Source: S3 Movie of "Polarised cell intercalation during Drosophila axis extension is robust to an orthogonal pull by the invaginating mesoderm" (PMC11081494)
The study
The authors film the ventral side of living Drosophila embryos during gastrulation, track thousands of cells, and compare wild type with twist mutants to ask whether the mesoderm has a mechanical influence on germband extension (GBE), the lengthening of the neighbouring ectoderm along the head-tail axis.

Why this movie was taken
It is the wild-type example (embryo wt201118) of how cells were assigned to tissues before measurement. Grey is Myosin II (GFP knocked into its regulatory light chain, sqh), shown as a maximum intensity projection of spinning-disc confocal stacks, before intensity normalisation. Coloured marks are overlaid on tracked cells: magenta, ectodermal germband; cyan, mesoderm or mesectoderm (not distinguished from each other). Unmarked cells were poorly tracked and excluded. Single panel; frames 30 s apart. The printed clock runs from -14 min 30 s to +30 min, with zero at the start of GBE. Anterior is probably left, as in the paper's figures, but this is not stated for the movie. No scale bar; about 20.5 °C.

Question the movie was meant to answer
Where are the cells of each marked tissue over time, how do they move and change, and how does the Myosin II signal look in them?

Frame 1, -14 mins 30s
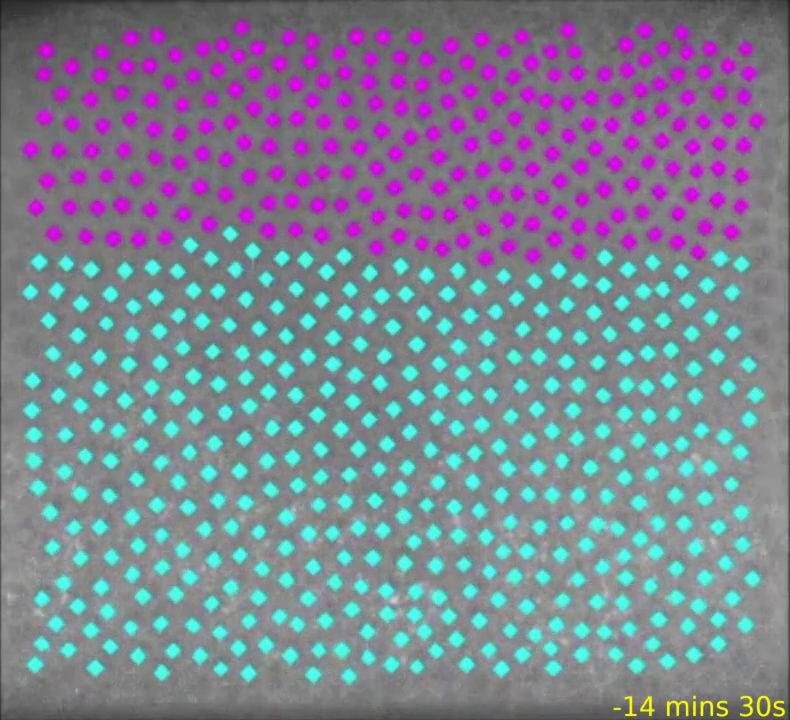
This is the ventral epithelium of a Drosophila embryo at the start of gastrulation. Known from other work, Twist and Snail specify the ventral mesoderm, whose cells build contractile actomyosin on their apical surfaces, constrict and fold inward as the ventral furrow. The mesectoderm borders them and later meets at the midline. In the neighbouring ectodermal germband, Myosin II then becomes enriched at junctions between anterior and posterior neighbours, driving intercalation that narrows and lengthens the tissue, while the invaginating posterior midgut pulls from behind. The study asks whether mesoderm invagination also mechanically affects this extension, using twist mutants, which fold poorly, as the comparison.

Here, 14.5 min before extension begins, the tissues still form one continuous sheet. Mesoderm/mesectoderm cells are broad and evenly spaced, with no furrow, and meet the germband along a nearly straight boundary; tracked germband lies on only one side, so this view is asymmetric. Myosin II is faint and diffuse in the germband, with no visible junctional cables. Small brighter flecks dot the mesoderm, mostly in the half away from the germband. They are probably early apical Myosin II, although a projection cannot establish their depth.

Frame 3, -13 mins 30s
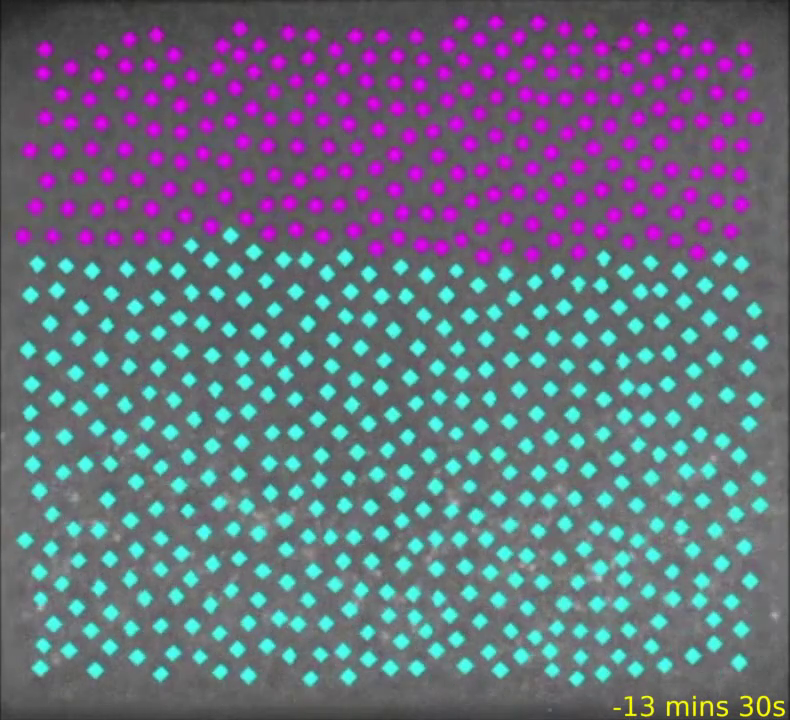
Myosin II is probably beginning to assemble on the apical surfaces of the mesoderm cells, ahead of any visible constriction. Its flecks now stand out more clearly in a patchy band along the mesoderm, several cell rows from the germband. Individual clusters change shape and brightness over 30 s while the band persists, as expected of short-lived actomyosin foci. In other studies, Twist and Snail targets, including Fog and T48, activate Rho signalling here, and early myosin pulses precede sustained constriction. The band may mark the future furrow near the ventral midline, but a projection cannot confirm this.

The contraction is not yet moving the tissue: mesoderm cells keep nearly the same neighbours and spacing, and the germband boundary stays put. Germband Myosin II remains diffuse, without visible cables. The background darkens across both tissues, more likely from display scaling than Myosin loss, so part of the flecks' gain in contrast may not be biological.

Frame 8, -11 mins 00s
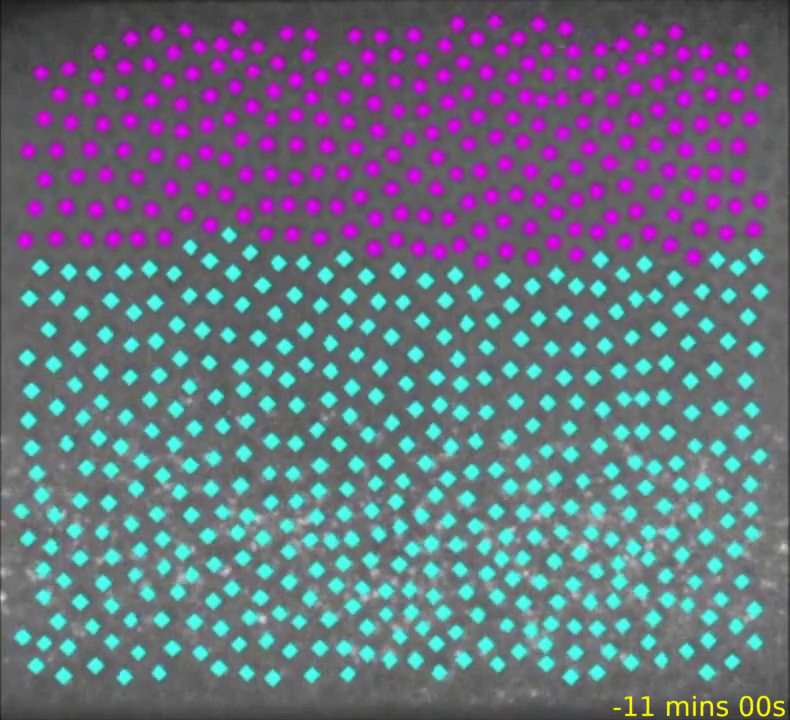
The mesoderm has gone from assembling Myosin II to beginning to pull the sheet together. Over 2.5 minutes the Myosin flecks become more numerous and form a wider band running along the head-tail axis, with new clusters in mesoderm rows closer to the germband. Individual foci still come and go, but the band as a whole strengthens, so more cells are probably joining the contractile programme and retaining apical myosin between pulses.

Cells on the germband side of the band have now drifted toward it by about 0.4 of a cell spacing, and by up to 0.6, while those on the far side move about 0.2 the opposite way. This convergence supports the idea that the band marks the future furrow. Closer spacing within it suggests early apical constriction, although the marks do not show cell outlines.

Movement fades toward the germband, whose edge shifts very little, so the intervening mesoderm rows are probably stretching slightly and absorbing the pull. Germband Myosin remains diffuse, and no furrow is visible.

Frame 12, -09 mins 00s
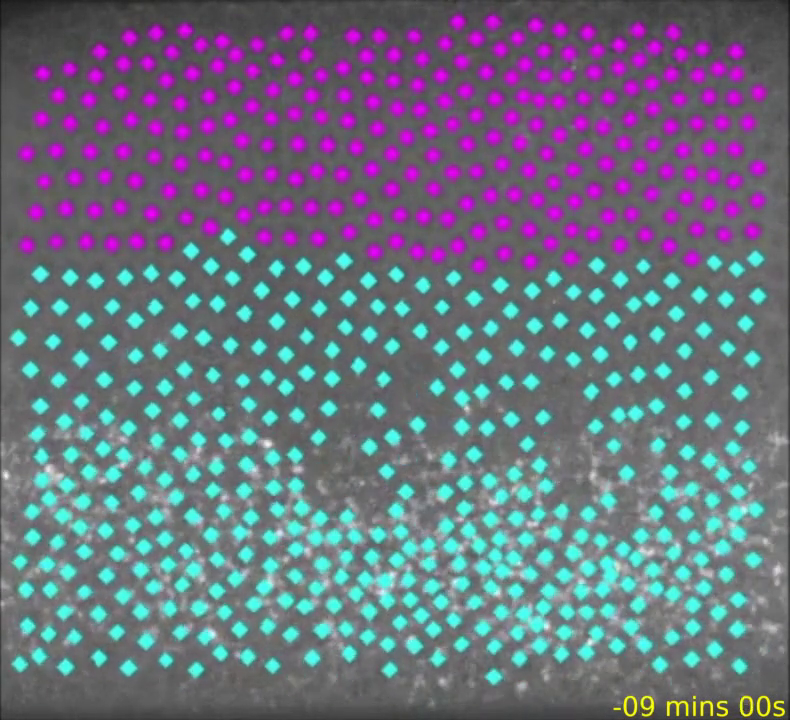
The mesoderm has moved into sustained contraction, with its central cells constricting while the rows beside them give way. Myosin II foci are brighter and more numerous, and many now lie close enough to form a patchy mesh along the head-tail axis. In other work, apical myosin in neighbouring cells links through adherens junctions into a tissue-wide contractile network, which is probably forming here.

Cells converge on the band from both sides, by about half a cell spacing, and pack closely within it, most tightly midway along and toward one end, so constriction is uneven along the axis. At that same end the mesoderm is also drawn inward along the head-tail axis by up to 0.7 of a spacing, and only slightly at the other end, so tension already acts along the strip. On the germband side, spacing opens as rows nearer the band travel farther than those behind them, supporting the earlier idea of stretching. The large unmarked patches there are lost tracks in a continuous sheet, probably because cells deform quickly, so they exaggerate this opening.

The pull may be starting to reach the germband: its edge shifts slightly toward the mesoderm near one end but hardly elsewhere. Germband Myosin remains diffuse, and no clear furrow is visible.

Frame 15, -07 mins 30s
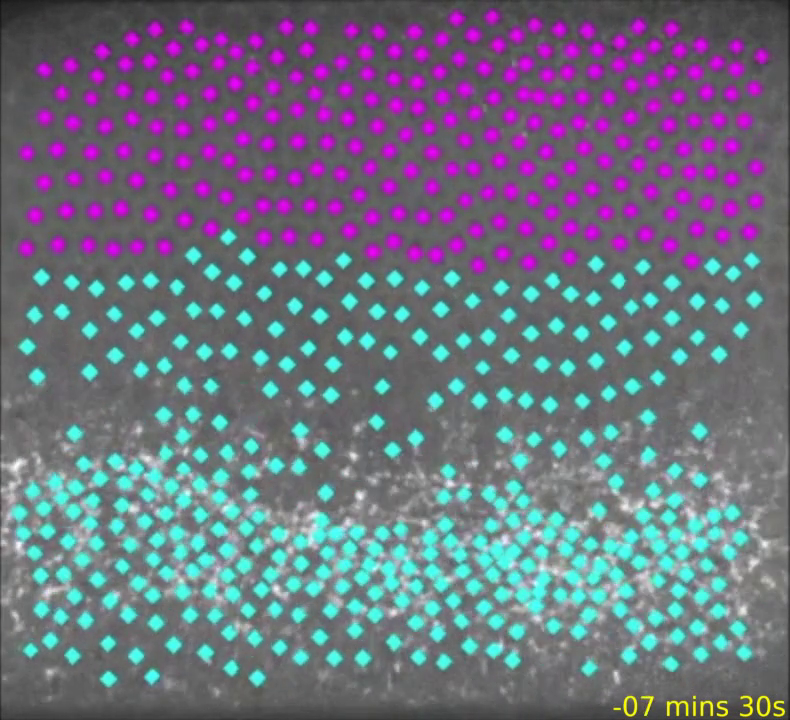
Constriction is spreading along the mesoderm, so the furrow-forming region now behaves more like one contractile strip. The end that lagged at -9 min is catching up: its cells draw together over these 90 s, and Myosin II brightens into short, connected streaks, consistent with foci linking into a supracellular meshwork. Packing remains tightest from midway along toward the other end.

Cells keep converging from both sides, with far-side rows now moving 0.7 to 1 cell spacing toward the band. Mesoderm at both ends also moves inward along the head-tail axis, by about half a spacing at the end that lagged and 0.8 at the other. Tension therefore acts along the strip as well as across it, as known in the ventral furrow, where it is strongest along the head-tail axis (PMC5440693).

Rows on the germband side spread farther apart along nearly the whole band, some still carrying scattered Myosin clusters. They are probably too weakly contractile to resist the stronger pull beside them. Displacement falls off sharply toward the germband, whose edge barely moves and whose Myosin remains diffuse. Stretching mesoderm therefore still absorbs most of the pull. No clear furrow is visible.

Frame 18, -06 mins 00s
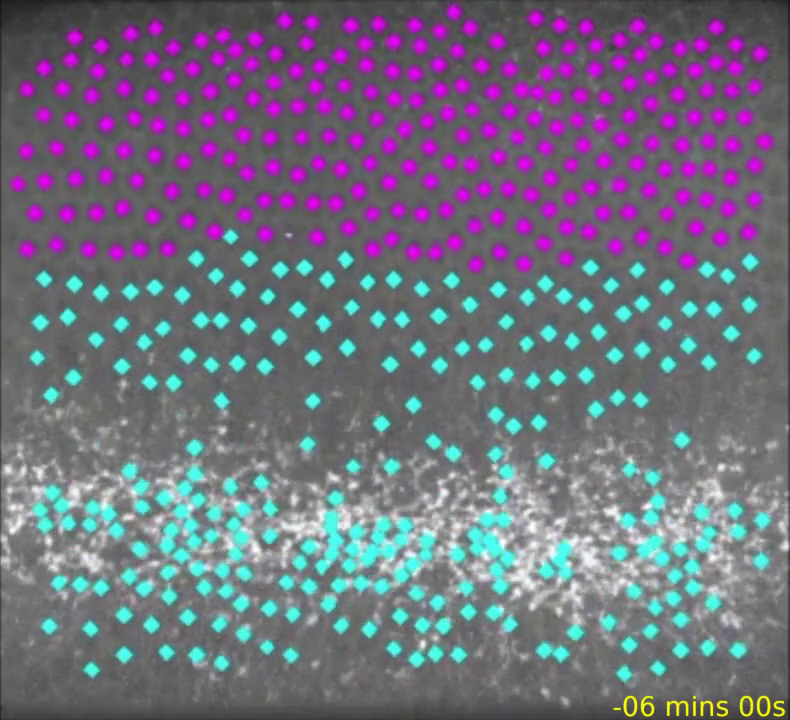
The mesoderm's contractile band has strengthened, and tissue on both sides is moving into it faster. Myosin II foci now merge into a dense, nearly continuous mesh along the head-tail axis, which supports the earlier guess that cells' apical networks are linking and transmitting tension.

Mesoderm rows beside the band move toward it slowly at first, then speed up over the last 30 to 60 s. Far-side cells travel 1 to 1.5 cell spacings in 90 s, and cells at both ends move inward along the axis by about one spacing, including in rows outside the band.

Many tracks disappear where packing and Myosin were already strongest. Myosin fills these patches, so cells remain there; their apices have probably become too small, or started sinking too far, to track. Invagination may be beginning, but the projection cannot show depth.

The germband edge still barely moves, while displacement rises row by row toward the band, so the intervening mesoderm keeps stretching. Germband Myosin stays diffuse.

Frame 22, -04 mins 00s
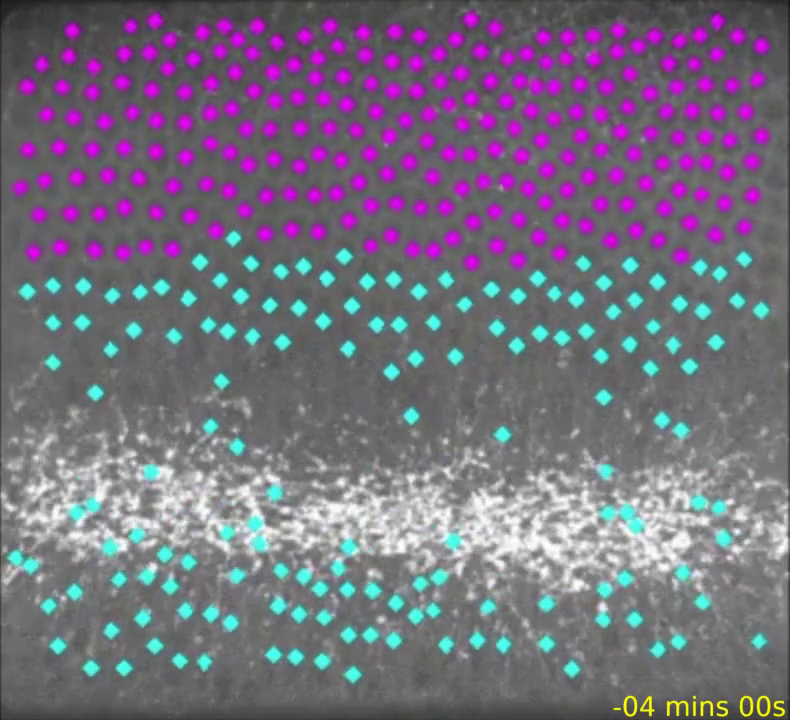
The mesoderm is drawing its contractile strip into a narrower, more continuous band and stretching the cells on both sides of it. Over two minutes Myosin II fills the remaining gaps in the mesh, and the far-side boundary sharpens as rows there travel about 1.7 cell spacings toward it, some more than two.

Nearly all tracks inside the band are now lost, progressively rather than at once, while Myosin stays strong. Apical constriction, with inward bending probably starting, would explain this, but no groove is clear.

On the germband side, tracks thin out and fine Myosin strands run from the band across the flanking rows, at right angles to it. They probably lie in mesoderm cells being drawn out toward the furrow-forming region. Cell outlines in the membrane movie of the same embryo show such elongation on both flanks, the far one included.

Axial tension may now be reaching the germband: its edge cells near both ends shift inward, while the outermost rows do not. The band itself shifts about half a spacing toward the germband, and the outer germband rows drift the same way, which suits a small embryo roll. Measured against the band, the germband edge closes in by about a third of a spacing, and the germband widens across the embryo by nearly 3%, so the pull does reach it. Germband Myosin still forms no cables.

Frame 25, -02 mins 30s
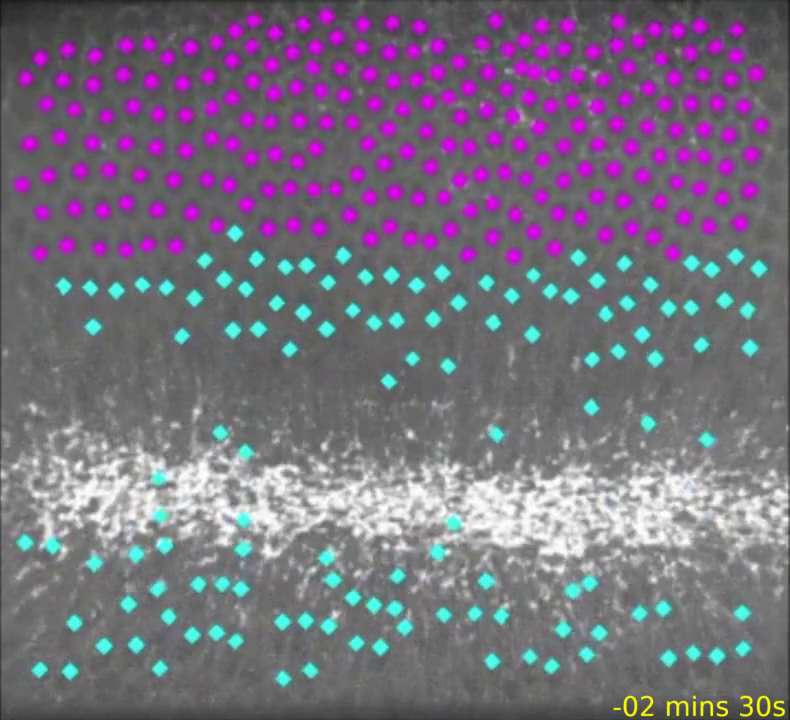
The mesoderm keeps pulling in its flanks, at about the pace of the previous two minutes. On the far side cells advance steadily by more than a cell spacing in 90 s, and rows near and far from the band move almost together. The Myosin II band shifts about 0.7 of a spacing the same way, so embryo roll probably supplies much of this motion and the remainder is convergence. Far-flank cells are nevertheless already drawn out: in the membrane movie of the same embryo they are about twice as long across the embryo as along it.

On the germband side, the mesoderm beside the germband hardly moves, but the band comes toward it, so the distance still closes by about half a spacing and the fine perpendicular Myosin strands persist. The band brightens into a denser mesh, and few tracks remain inside. Inward bending has probably begun: no groove is clear in the Myosin, but in the membrane movie closed, depth-like contours already surround the posterior half of the constricting strip.

The whole germband shifts slightly away from the midline, its outer rows most, as a roll would cause. It is also widening, by about 2% in these 90 s. Inward axial displacement at both ends continues, strongest in the mesoderm and fading across the germband, which supports axial tension spreading from the mesoderm. Germband Myosin shows scattered flecks but no cables.

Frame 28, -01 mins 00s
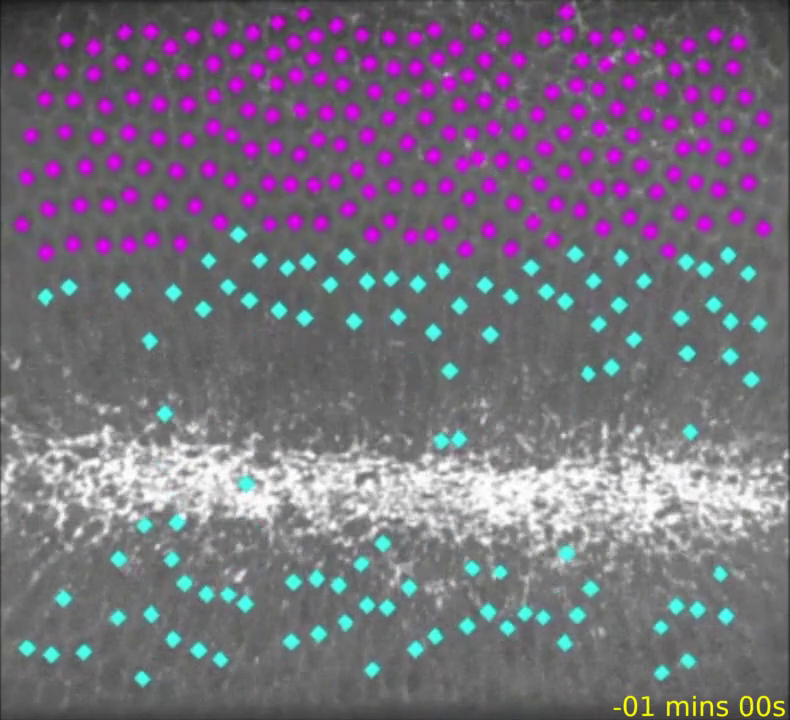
The mesoderm is still drawing its flanks inward, and the pull now reaches closer to the germband. Far-side rows travel 1.2 to 1.8 cell spacings, fastest in the last 30 s. The Myosin II band itself shifts about 0.6 of a spacing toward the germband, so part of this motion is probably embryo roll, as suspected earlier. The band's far edge draws in, so contraction continues. The projected Myosin shows no groove, but the membrane movie of the same embryo has nested depth-like contours within the strip by now, so it is probably already sinking. Few tracks remain inside.

On the germband side, mesoderm rows nearer the germband, which had not been approaching, now move up to about half a cell spacing toward the band. The germband edge barely shifts while its outer rows drift away, so the germband widens across the embryo, by about 3% in 90 s and 15% since the first frame. Mesoderm pull against dorsal resistance would do this; curvature could contribute.

Axial inward movement persists at both ends, including in edge germband cells. Germband Myosin remains scattered flecks without cables, so these shifts occur before any visible junctional enrichment.

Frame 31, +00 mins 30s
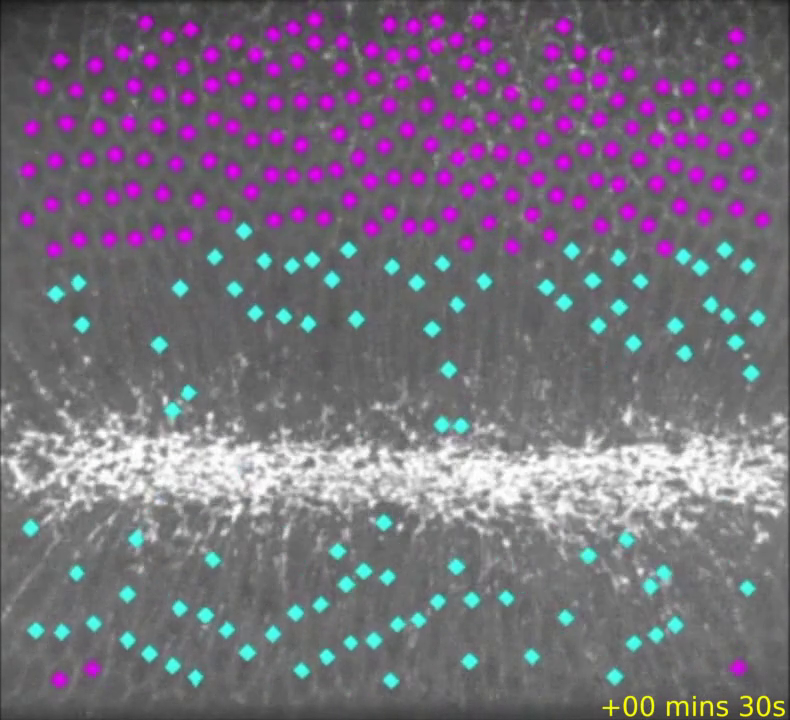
The mesoderm is still drawing in its flanks as the clock passes zero, and it is probably already bent into a groove. In the membrane movie of the same embryo, nested depth-like contours enclose most of the contracting strip from -0.5 min. The projected Myosin II hides this: its band narrows slightly and loses its last interior track, but shows no cleft.

Far-side rows advance by a cell spacing or slightly more while the Myosin band shifts about 0.6 of a spacing the same way. Somewhat under half their motion is therefore true convergence, with embryo roll probably supplying much of the rest. Myosin strands fan from the band across the far rows, whose cells were already drawn out to more than twice as long as wide; rows near and far from the band now move together, so this flank stretches little further. The first far-side germband cells are also tracked, brought into view by this movement.

Germband extension is not yet visible. Edge cells at both ends still shift inward along the axis, more clearly at one end, while outer rows drift farther from the midline than edge rows, so the germband keeps widening and is now about 18% wider than at first. Myosin flecks and short streaks are a little clearer in its outer rows, perhaps early junctional enrichment, but there are no continuous cables.

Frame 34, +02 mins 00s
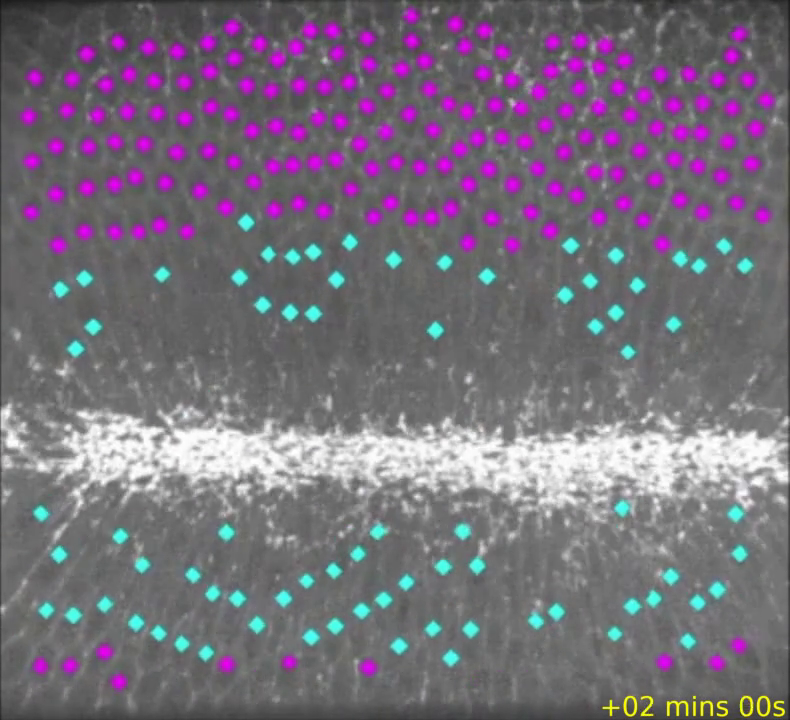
The outer germband may now be starting to lengthen, while the mesoderm still pulls its neighbours inward. In the outer rows, cells at the probable anterior end drift outward by up to a third of a cell spacing and those at the posterior end hardly at all, so these rows lengthen by about 1%. Edge cells next to the mesoderm still shift slightly inward at one end and stay nearly put at the other, so edge rows shorten by about 1%. Mesodermal axial tension could be delaying extension nearby. The germband also keeps widening across the embryo, by about 3.5% in 90 s. Its Myosin forms more short streaks across the head-tail axis, as expected at junctions between anterior and posterior neighbours, but no continuous cables.

The contractile band becomes denser, and its end on the inward-shifting side retracts by about a cell spacing, drawing long Myosin strands toward it. Far-flank mesoderm advances 1 to 1.5 spacings. The band and the far-side germband both move only about 0.6 the same way, which supports roll plus true convergence. On the near side, most tracks beside the band disappear. Stretching and inward bending explain this: the Myosin projection shows no groove, but a long, lens-shaped groove is plain in the membrane movie of the same embryo by about this time.

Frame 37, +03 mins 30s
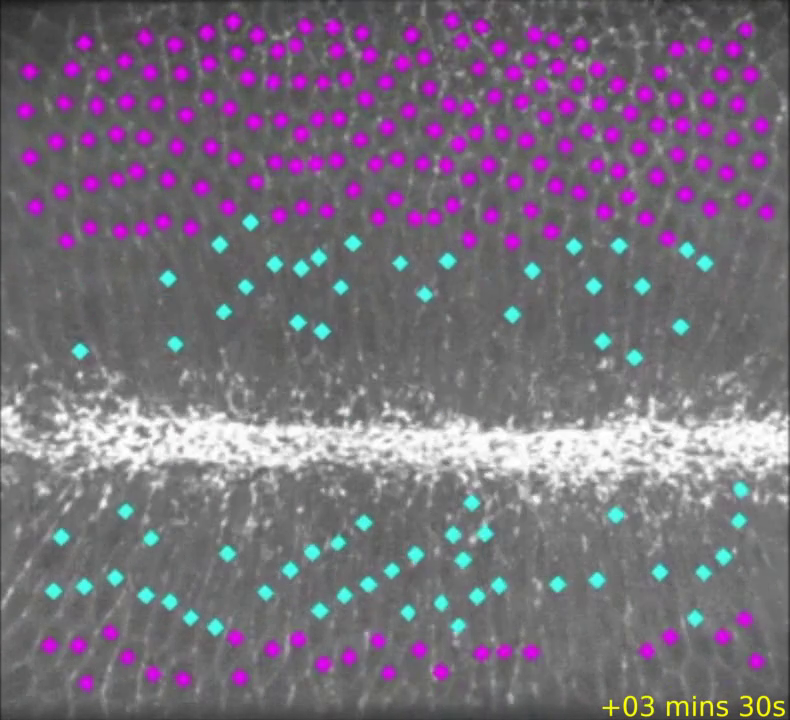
The mesoderm is still contracting, and its pull, or the embryo's roll, now carries the far-side germband almost at mesoderm speed. Both tissues advance about one cell spacing, while the Myosin II band shifts about half a spacing. The far flank therefore converges with little further stretching between the tissues. The band narrows mainly from the far side and becomes more compact. Its compaction probably reflects a groove that the membrane movie of the same embryo shows running along nearly the whole strip, although the Myosin projection does not resolve it.

On the near side, surviving mesoderm tracks move up to half a spacing toward the band, while the germband edge stays put or moves slightly away, so the cells between them keep elongating. Loose Myosin clusters also increase beside the band.

Axial motion is changing. Mesoderm and edge germband at both ends now drift toward the same, probably posterior, end. Posterior midgut pull or whole-embryo movement could explain this. Outer rows still lengthen by about 1%, supporting early extension, while edge rows have stopped shortening. The germband goes on widening, by about 2% in 90 s, as its outer rows lag behind. Its Myosin streaks become clearer toward the probable posterior, without continuous cables.

